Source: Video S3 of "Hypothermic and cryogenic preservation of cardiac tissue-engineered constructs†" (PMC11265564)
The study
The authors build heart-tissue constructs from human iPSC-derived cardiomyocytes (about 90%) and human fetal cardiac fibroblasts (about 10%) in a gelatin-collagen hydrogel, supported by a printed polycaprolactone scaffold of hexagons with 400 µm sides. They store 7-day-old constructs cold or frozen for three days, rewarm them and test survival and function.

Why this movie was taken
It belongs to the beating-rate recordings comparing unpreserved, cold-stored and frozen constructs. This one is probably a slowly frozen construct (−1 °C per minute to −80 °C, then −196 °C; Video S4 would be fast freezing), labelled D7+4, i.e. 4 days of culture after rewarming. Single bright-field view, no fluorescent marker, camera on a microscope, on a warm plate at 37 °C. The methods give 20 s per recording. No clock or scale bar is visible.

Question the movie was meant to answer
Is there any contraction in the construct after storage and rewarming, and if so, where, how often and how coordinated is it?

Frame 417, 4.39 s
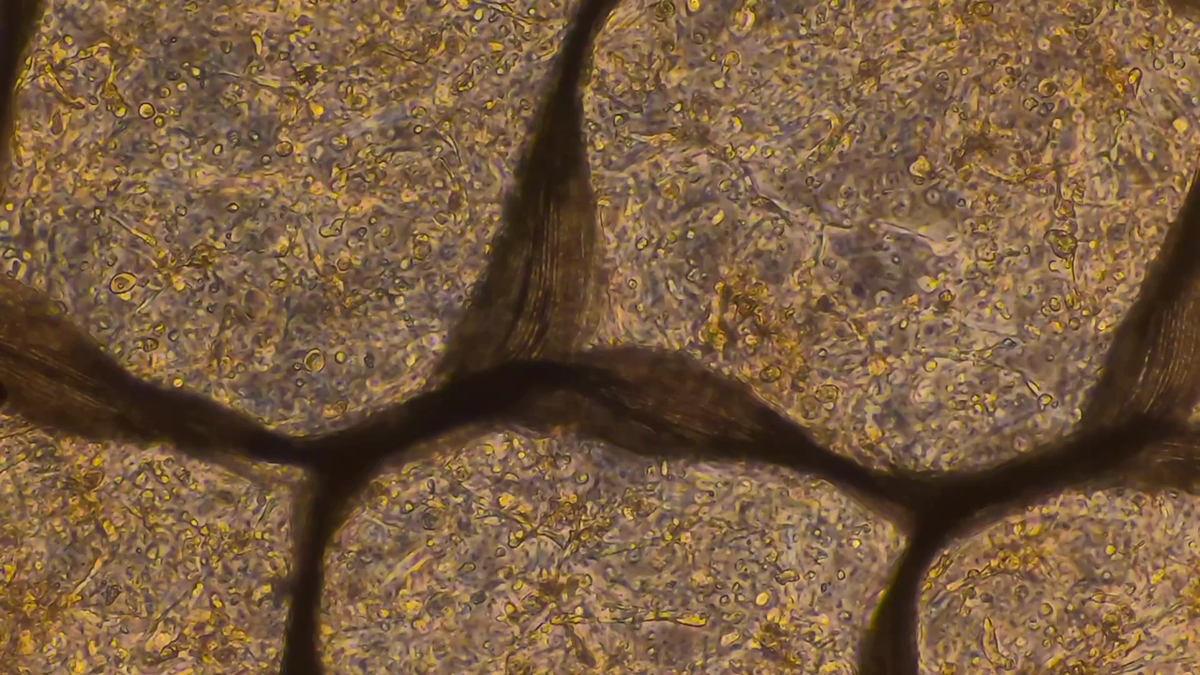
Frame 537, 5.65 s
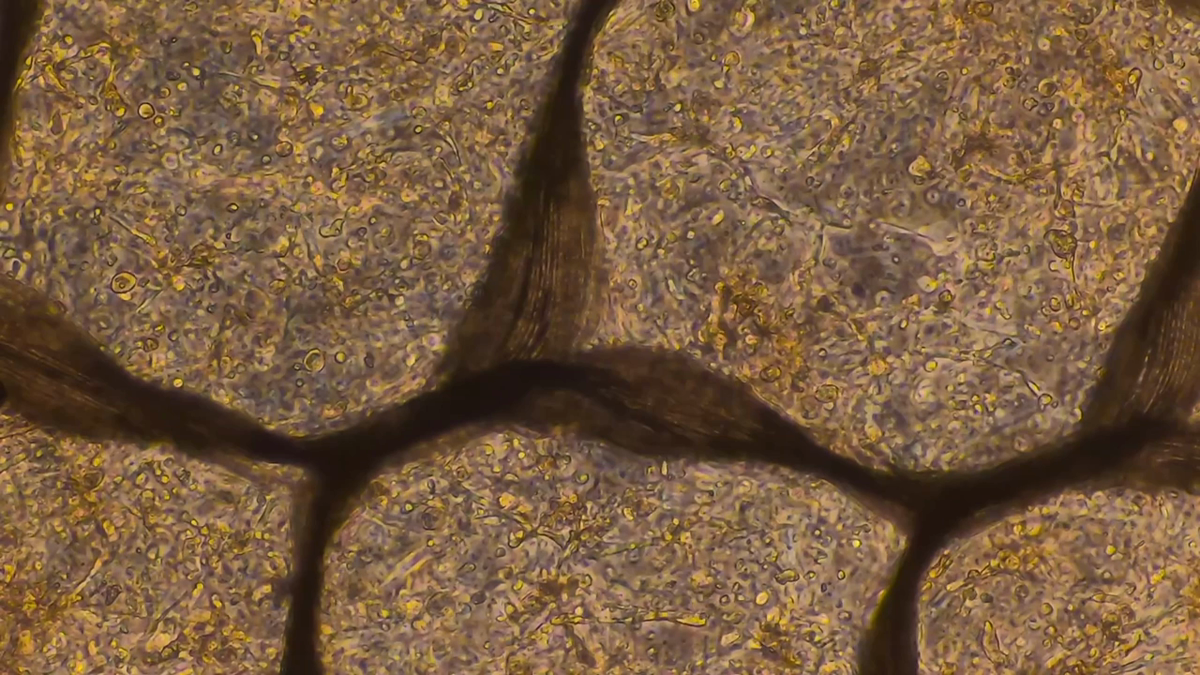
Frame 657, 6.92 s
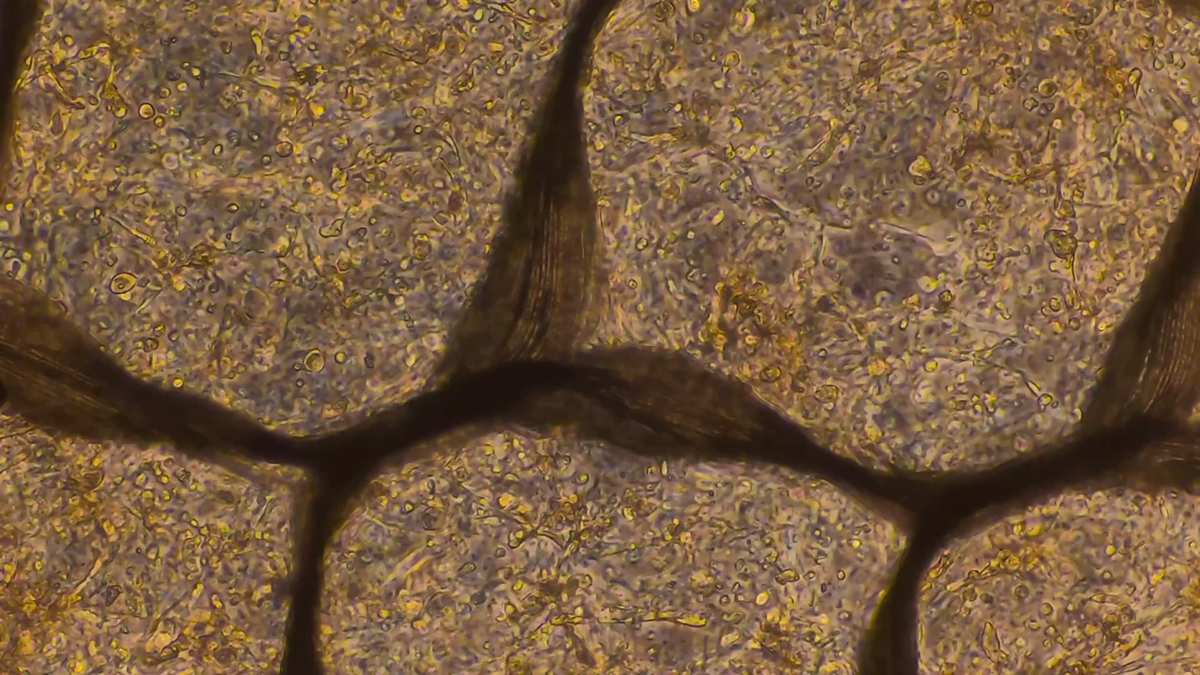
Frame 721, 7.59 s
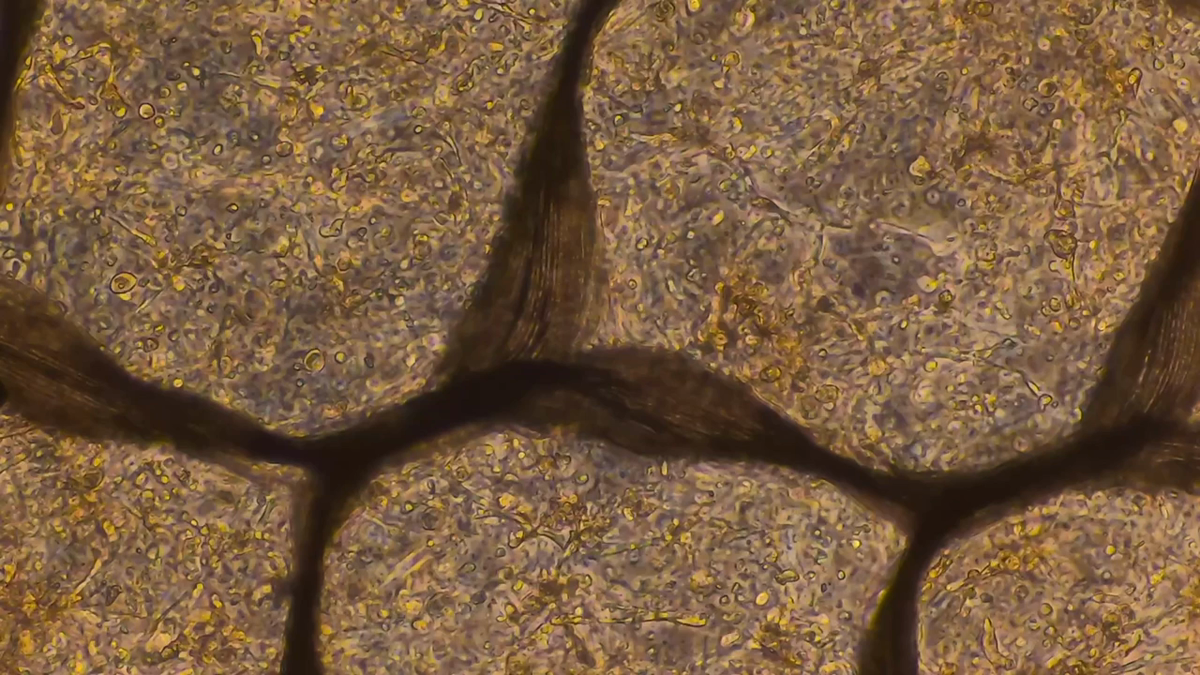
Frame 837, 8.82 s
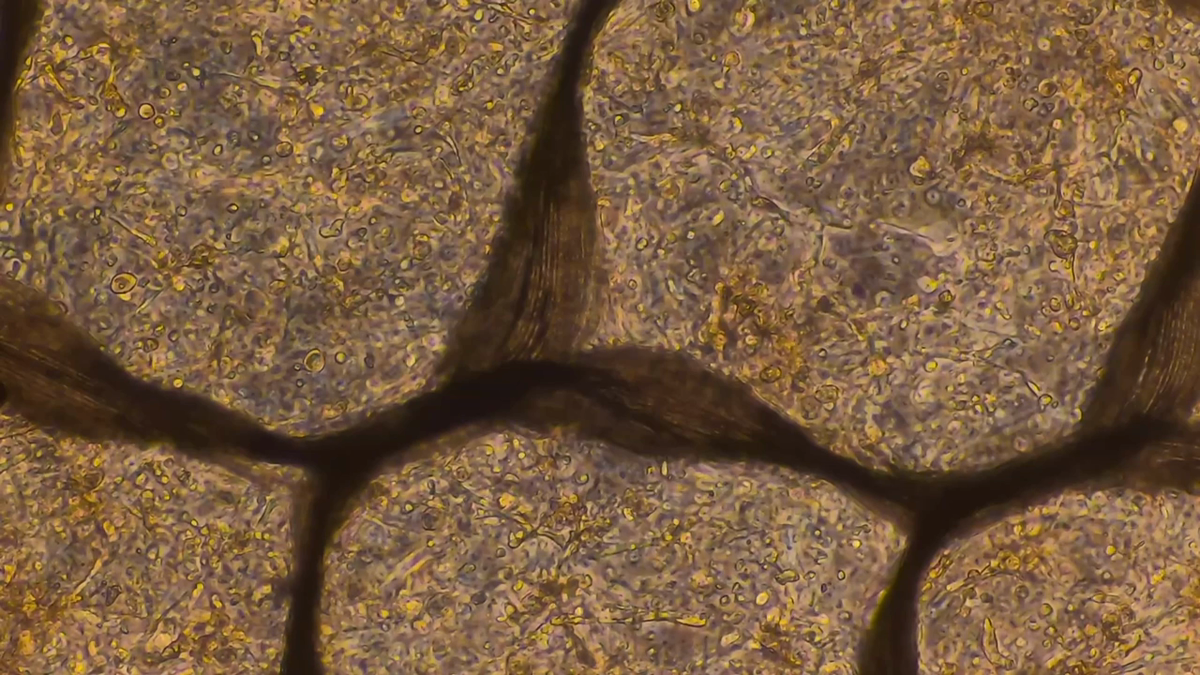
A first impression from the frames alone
Two separated patches keep a constant lag and seem to share beat-to-beat variation. Shown (timings from the notes): the strip beats at about 6.1, 7.9, 9.65, 11.4, 13.1, 15.0 and 16.7 s, and the strand at about 6.4, 8.2, 10.0, 11.7, 13.4, 15.25 and 16.95 s. The lag stays near 0.25-0.35 s for seven beats. The strip's one long interval (about 1.9 s) is matched by a long one in the strand (about 1.85 s), and both then shorten to about 1.7 s. Matching periods could be chance; matching irregularities are harder for independent pacemakers to produce. Known: well-coupled cardiomyocytes conduct across a pore of this size in far less than 0.3 s. Inferred: a weak or high-resistance link, perhaps a fibroblast or thin cell bridge, a stretch-mediated pull, or two weakly entrained pacemakers. Caution: times are rounded to 0.05-0.1 s, so the shared variation rests mainly on one long interval.

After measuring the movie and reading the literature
Two neighbouring heart-cell patches beat in near step
In lab-grown heart tissue that had been frozen and thawed, one pair of neighbouring patches beat at almost the same rate with a nearly fixed delay, but they do not share beat-to-beat irregularity as truly linked tissue does in the control movie, so a link is not shown.

The claim that needed proof, shared beat-to-beat variation, came out against. After slow freezing and rewarming, this construct beats in scattered patches, and the question was whether a strip beside a scaffold wall and a strand in mid-pore are linked.

Both patches are real. Over ten mid-movie beats the mean intervals are 1.775 and 1.762 s. The lag falls from 0.35 s to about 0.26 s in four beats and then stays between 0.23 and 0.29 s. The strip leads in 15 of 15 beats. The 'long' 1.9 s interval is 1.79 s, and interval correlation drops from 0.87 with rounded times to 0.45, p = 0.11. Unlinked patches in different pores reach 0.80. In the unpreserved control S1, 3 of 3 linked same-pore pairs reach 0.88-0.92 with lag scatter of 8-16 ms, including one pair with the same jitter. The strip and strand scatter by 26-33 ms. Firm one-to-one conduction with a fixed delay is therefore unlikely.

What remains is a rate match. The first and last second of the file run four times faster in all eight patches tested, which suggests a variable-frame-rate file; absolute seconds may be about 26% too long, but the container could not be inspected. Undoing this gives 15 beats whose mean periods differ by 0.16%, with 0.18% timing error and 0.023 cycle net slip. Each patch belongs to a wider territory; the two nearly meet, and beat time steps at the boundary.

Is the match chance? Among 13 sites, some pair within 0.3% is expected with P = 0.37; among the 10 pairs of this pore, with P = 0.06. The pore was picked after the fact. I put independent pacemakers at about 50% and weak coupling at about 45%. Passive dragging is unlikely, since the strand is still at strip onset, though a slight pull on its near side is not excluded.

No delayed pair was found in the other three movies opened (0 of 3). Only S1 was a real test; S2 and S4 gave no pair to measure. Untested: electrical or calcium activity across the boundary, the cell type there, pacing or silencing one patch, and any longer recording.

The paper reports patchy, unsynchronised clusters for this video and plots only mean rate. Delayed, imperfect synchrony through fibroblasts is known from PMC3123623, with far shorter delays. At most this is one unproven new case of a known kind.

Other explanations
1. Weak or intermittent excitation coupling across the boundary, rim strip leading: about 45%. For: 0.16% period match over 15 beats, strip first in 15 of 15, step-like delay at the boundary, early shortening then plateau. Against: intervals do not follow each other as in S1 linked pairs; lag scatter larger; the lag falls early, which may equally be slow drift; the relaxation test (slope -0.61) is met by 29-51% of independent random walks. Firm one-to-one conduction with a fixed delay is disfavoured by a check. Route (myocyte, fibroblast, stretch trigger) untested.
2. Passive pull of the strand by the strip: under 3%. The strand moves by at most 0.03 of its amplitude at strip onset and has its own sharp, longer contraction about 0.27 s later. The nearer sub-region (x 725-775) shifts by about -0.06 with SEM up to 0.04, so a slight pull there is not excluded. Stretch as a trigger is untested.
3. Imaging artefact: about 2% for beats and lag. Onsets do not cluster at the 30-frame refresh phase, global motion was subtracted, other patches differ in period. The time base does distort absolute seconds and the edges.

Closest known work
Nearest: PMC3123623 (opened by passage): cardiomyocytes joined through fibroblasts on a chip synchronise with added delay (0.7-6 ms through one fibroblast, 11 ms through two), interval fluctuation is not always reduced, synchrony can be lost. Same: delayed, imperfect synchrony. Differs: defined pairs, electrodes, delays about 20 times shorter or more, no gel, no freezing. Left as new: only one pair with a nearly fixed 0.2-0.35 s delay between neighbouring territories in a thawed construct, coupling unproven.
PMC8178324 (opened by passage): cardiomyocyte clusters settle to a common interval; the passages read show no fixed delay between separated patches.
PMC8313529 and PMC5081362 (search openings only, not opened): mechanical cooperation of spheroids; simulated myofibroblast effects on conduction.

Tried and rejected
Shared interval variation as proof of coupling: rejected against unlinked pairs and S1 linked pairs. Relaxation test: rejected. 'The jitter is too small for the test to decide', my first reading: narrowed, because an S1 pair with 26 ms jitter gives 0.88; small noisy sub-regions of one territory in this movie still give only 0.50-0.71. Constant 0.40 s lag in S1: rejected, a sign error compared onset with relaxation. The drifting cluster and x 900 pair as a control for locking: weak, since their periods differ by 3.6%. A 2:1 relation of the x 780, y 260 patch to the strip: it precedes a strip beat by 0.04-0.52 s in 6 of 6 events, post hoc, left as a lead. Edge seconds as bursts: rejected, all patches tested speed up together. Latency map: some blocks failed through sign choice; territories rest on the folded map and traces.

